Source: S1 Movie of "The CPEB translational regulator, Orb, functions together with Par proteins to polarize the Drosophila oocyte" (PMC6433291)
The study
Orb encodes an RNA-binding protein that regulates translation of mRNAs in the female germline. The authors lower orb activity in Drosophila egg chambers, using mutant combinations or RNAi, and examine the oocyte during mid-oogenesis, including its microtubules, actin and cytoplasmic movements.

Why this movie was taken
It shows a live stage 9 oocyte heterozygous for the weak allele orb-mel (orb-mel/+), for comparison with oocytes of lower orb activity filmed in the same way. The oocyte also carries one copy of endogenously tagged Patronin-YFP (green); Patronin binds microtubule minus ends. Single panel, one colour, no labels, clock or scale bar; the paper does not say what the bright granules are. Filmed in halocarbon oil on an inverted confocal microscope, one image every 5 s for at least 2 min according to the caption; this file has 22 frames. Playback is stated as 30 frames per second. Pixel size is not given.

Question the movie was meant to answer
What movements, if any, occur in the cytoplasm of a stage 9 orb-mel/+ oocyte, and how fast and how directed are they?

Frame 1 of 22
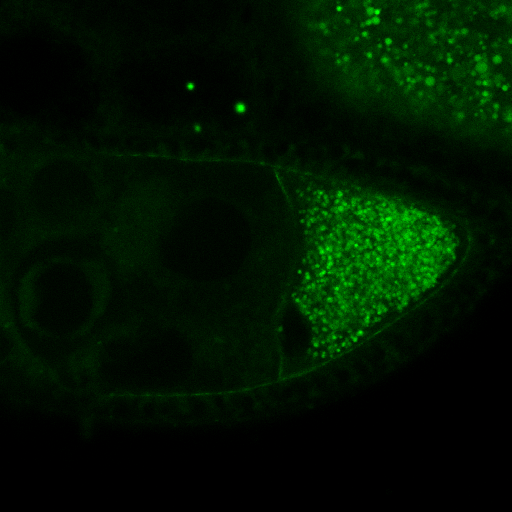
This is a Drosophila egg chamber in mid-oogenesis. Large nurse cells with dark nuclei lie toward the anterior and feed the oocyte at the posterior, and a follicular epithelium encloses both. The dark oval in the oocyte's anterior corner is probably its nucleus, which would make that corner dorsal, as expected by stage 9.

Granules pack the oocyte but are nearly absent from the nurse cells, so they are probably autofluorescent yolk rather than Patronin. Yolk is taken up from outside by the oocyte. Patronin-YFP may contribute to the faint lines along the cell boundaries. The larger granules beyond the follicle cells probably belong to a neighbouring, older egg chamber.

In other work, Patronin helps anchor microtubule minus ends at the anterior and lateral cortex, and kinesin moving along these microtubules stirs the cytoplasm. At stage 9 an actin mesh keeps this flow slow and disordered, which lets determinants such as oskar mRNA localise; fast streaming normally begins around stage 10B, after the mesh disappears. The movie asks how the cytoplasm moves when one orb copy is weakened, using the granules as passive tracers.

The oocyte is now densely filled, with granule-poor zones beside the nurse cells and at the posterior tip. The granules form no obvious swirls or aligned streams, but one still cannot show whether they are moving.

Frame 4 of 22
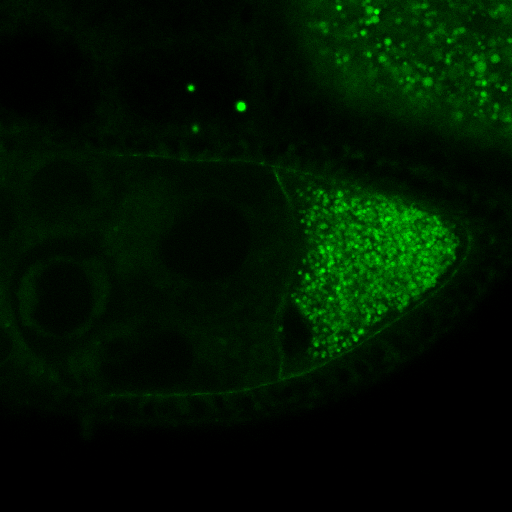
The oocyte's cytoplasm is not streaming fast over these roughly 15 s, but its anterior half is already creeping in organised patches. Just behind the anterior margin, granules move together toward the corner opposite the nucleus. On the posterior side of the nucleus, a second patch moves posteriorly and inward from the cortex. The fastest granules advance about two-thirds of their width. Those at the very anterior edge and in the posterior half hardly move.

The nucleus, the nurse cell border and the oocyte outline hold still, and the two patches head different ways, so these are internal currents rather than drift of the egg chamber. In other work, fast streaming at 100 to 400 nm/s (PMC7616086) would carry granules about their own width or more in this time. Slow, patchy movement is what one would expect if the actin mesh still restrains kinesin-driven stirring, although neither actin nor microtubules can be seen here. The interval is too short to tell whether each patch keeps its direction.

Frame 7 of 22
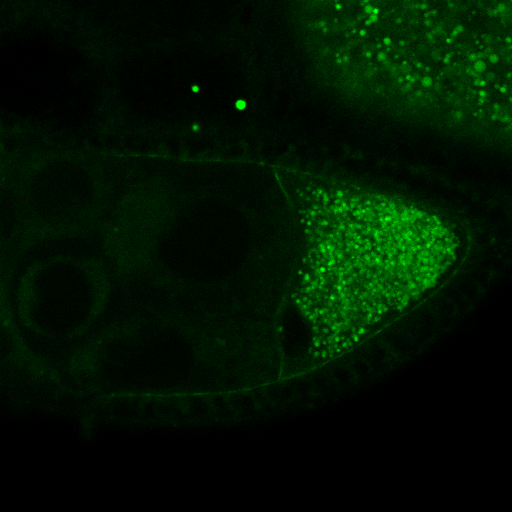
The oocyte's two slow currents persist, now for about 30 s in all. Granules just behind the anterior margin keep moving toward the corner opposite the nucleus, and the patch beside the nucleus keeps moving posteriorly and inward. At least one granule in the first current has now travelled slightly more than its own width. The outermost anterior granules and the posterior half stay nearly still, and the granule-poor anterior and posterior zones keep their shapes. Because the small steps add up, this is flow and not only jostling.

One bright droplet outside this egg chamber also moved by most of its own width in this interval.

Probably kinesin, carrying cargo along microtubules, drags the nearby cytoplasm with it, in directions that differ from place to place. Passive jiggling would not keep one heading. In wild-type stage 9, yolk flow is likewise slow and strongest in the anterior half (PMC4580948), so one weakened orb copy has not visibly released fast streaming.

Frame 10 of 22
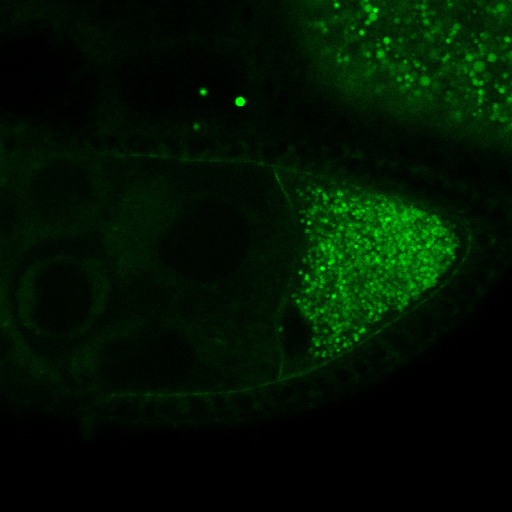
The oocyte keeps the same slow currents about 45 s into the recording. One especially bright granule near the middle of the anterior margin, just behind the outermost row, crept only about a quarter of its width in these 15 s, but in the same direction as before. Faster neighbours, closer to the corner opposite the nucleus, moved by about half a width. The patch beside the nucleus also continues posteriorly and inward. In the posterior half, granules hold their arrangement.

Judging scale only from the usual size of a stage 9 chamber, streaming at 100 to 400 nm/s (PMC7616086) would by now have carried granules several of their own widths. The usual stage 9 flow is far slower, about 14 nm/s on average (PMC4580948). The slow creep here fits that range, with the currents running above the average. Granules in the packed interior shift so little between images that their pattern can still be followed, and no cell-wide swirl appears.

The nucleus stays in its corner, so no strong current is dislodging it. The restraint is probably actin, with crowding by yolk perhaps contributing.

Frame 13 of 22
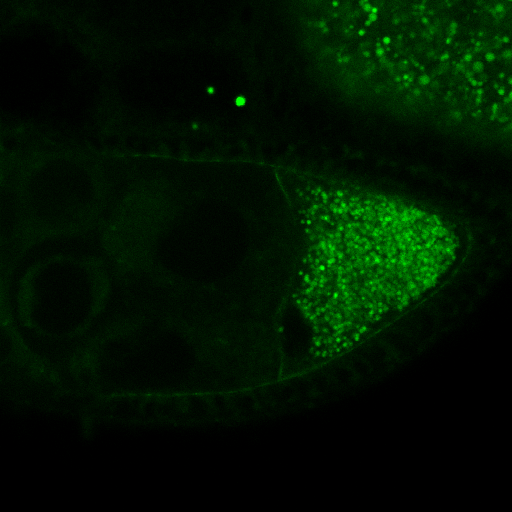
The oocyte's slow currents have now lasted about 60 s without changing place or general direction. A second bright granule, a little deeper and nearer the nucleus, moved by less than half its width in this interval, yet these small steps have carried it about one and a half widths posteriorly and inward since the start. In the current behind the anterior margin, the fastest granule followed has gone about two widths toward the corner opposite the nucleus. Such steady headings favour motor-driven flow over passive jiggling, which would go back and forth, although the motors are not shown. The posterior half remains nearly still, so whatever drives or permits movement acts mainly in the anterior half. Microtubules are denser there in other stage 9 oocytes, which is a likely reason.

Outside the chamber, a small droplet moved steadily by about its own width while its larger neighbour stayed put. In the neighbouring chamber, several yolk-like granules shifted too. Its typical granule moves more than the typical one in this oocyte, but this oocyte's fastest anterior granules keep pace with it. Slight movement of that whole chamber could also contribute.

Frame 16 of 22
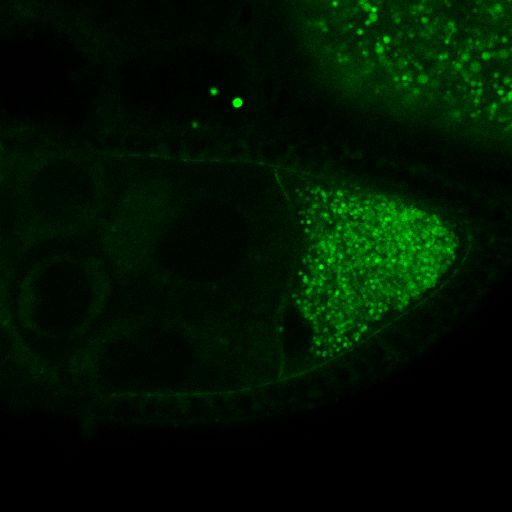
The oocyte's anterior currents continue at about 75 s, and the one beside the nucleus has become slightly quicker and more uniform in direction. Its fastest granule advanced by more than half a width, still moving inward from the cortex. Behind the anterior margin, granules still move toward the corner opposite the nucleus, now veering slightly toward the nurse cells. Deeper on that side, a weaker patch moves anteriorly. These currents cover only short stretches, a few granule widths across, and do not join into one swirl. The nucleus keeps its corner and the posterior half stays nearly still.

The neighbouring chamber moves too. Some of its granules moved by roughly half their width or more, mostly in one general direction, while others nearby hardly moved. Such unequal shifts are hard to explain by the whole chamber sliding, so my earlier alternative weakens; its cytoplasm is probably slowly flowing.

The two bright droplets, which lie over the neighbouring chamber's nurse cells, shifted toward each other; what carries them is unclear. Slow movement in short, separate patches fits restrained stage 9 cytoplasm, whether the restraint is actin, weak motor drive or crowding.

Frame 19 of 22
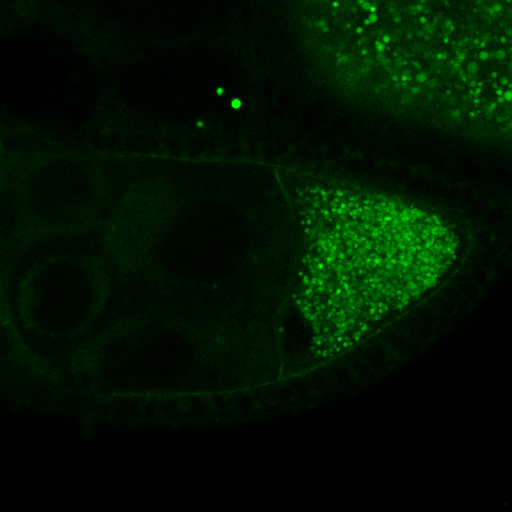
The oocyte's slow anterior flow goes on at about 90 s. The current behind the anterior margin still heads for the corner opposite the nucleus, and the one beside the nucleus still heads posteriorly and inward, with the fastest granules covering about half a width or more in 15 s. The bright granule just behind the margin took another small step the same way, so it is creeping steadily rather than held. Granules in the outermost row keep their places to within a fraction of their width, and the nucleus stays in its corner. Movement just behind a nearly still edge suggests that the cortex resists or anchors nearby material.

In the neighbouring chamber, several large granules crept on by up to about a third of their width, mostly one way, while others barely moved. This agrees with slow flow there but adds little, as the steps are small.

Two small droplets outside this egg chamber advanced together by over half their width. The oocyte itself shows persistent local flow without fast streaming; what limits it stays unseen.

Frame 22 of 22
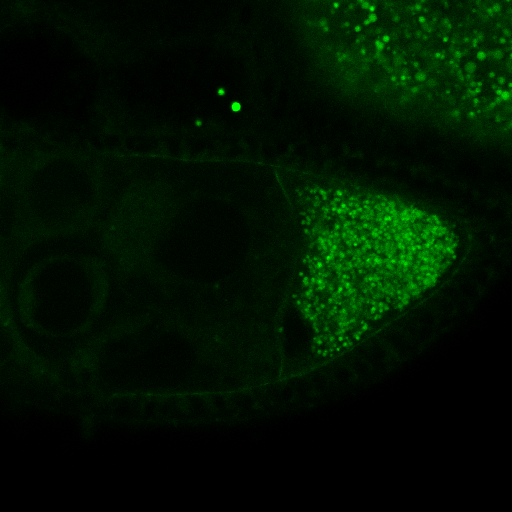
The oocyte ends the recording, at about 105 s, with the same slow currents in its anterior half. The fastest granules there have travelled nearly four of their own widths in nearly constant directions, the bright granule behind the margin about one and a half, and most posterior granules less than a fifth. Assuming a typical stage 9 chamber size, flow averages very roughly 10 to 20 nm/s over the oocyte and reaches perhaps 50 to 80 nm/s in the currents. That is below late streaming at 100 to 400 nm/s (PMC7616086) and resembles wild-type stage 9, including the stronger movement in the anterior half (PMC4580948).

In the neighbouring chamber, granules deeper inside crept the same way by up to about a third of their width, while those nearer its edge moved less. Flow that weakens toward the cortex would look like this, though slight deformation of that chamber could too.

So one weakened orb copy leaves this oocyte without visible premature fast streaming, but not without flow. A restraining actin mesh would explain that, but neither actin nor motor activity is shown, and the effect of lower orb needs the companion movies.

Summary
The oocyte grows at the posterior of the egg chamber, fed by nurse cells and enclosed by follicle cells. Granules, probably autofluorescent yolk, pack it and trace cytoplasmic movement. In other work, kinesin moving along microtubules stirs this cytoplasm, while actin keeps stage 9 flow slow and disordered until fast streaming begins around stage 10B (PMC2034408). From 0 to 105 s, this oocyte's anterior half flowed slowly in persistent local currents. One ran just behind the anterior margin toward the corner opposite the nucleus; another ran from beside the nucleus posteriorly and inward. The fastest granules travelled nearly four of their own widths, while the outermost anterior row, the probable oocyte nucleus and the posterior half stayed nearly still. The currents did not join into a cell-wide swirl. Granules deep in the neighbouring chamber also crept mostly one way, some by more than their own width in total. The oocyte probably remains under actin restraint, although weak motor drive or crowding could also contribute; actin, microtubules and motor activity are not shown.

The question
The movie answers this largely, except for absolute speed. This orb-mel/+ oocyte shows slow flow that is directed locally and keeps its direction for the whole recording, but is coherent over only a few granule widths and is not fast streaming. Comparing frames 1, 7, 13, 16 and 22 shows this best, because granules behind the anterior margin stay recognisable while they creep. Assuming a typical stage 9 size, flow averages very roughly 10 to 20 nm/s and reaches perhaps 50 to 80 nm/s in the currents. Wild-type stage 9 oocytes average about 14 nm/s, with flow strongest in the anterior half (PMC4580948). In the two companion movies of orb-mel/orb-343 oocytes, flow is several times faster relative to oocyte size and coherent over a larger part of the oocyte. One oocyte, without a scale, still cannot show whether losing half of one dose alters the flow; that needs more oocytes and wild-type controls.

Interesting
1. Granules deep in the neighbouring chamber drift further than those near its edge, clearest between frames 1 and 22. This could be slow directed flow resisted near the cortex (moderately sure), or the chamber deforming. Velocity mapping with a follicle cell membrane marker, with and without microtubule depolymerisation, would separate these.

2. A band between the nurse cell border and the granules stays granule-poor throughout. Yolk may be taken up mainly along follicle-facing membrane, or anterior cytoskeleton may exclude it. The band is clear; its cause is a guess. Fluorescent yolk protein uptake, imaged with actin and microtubule markers, could test both.

3. One nurse cell shows a persistent ring of signal around its dark nucleus, stronger than in its neighbours. It could be Patronin on perinuclear microtubules, autofluorescence, or the section's depth through that cell (low confidence). Untagged controls, z-stacks and microtubule labelling would distinguish these.

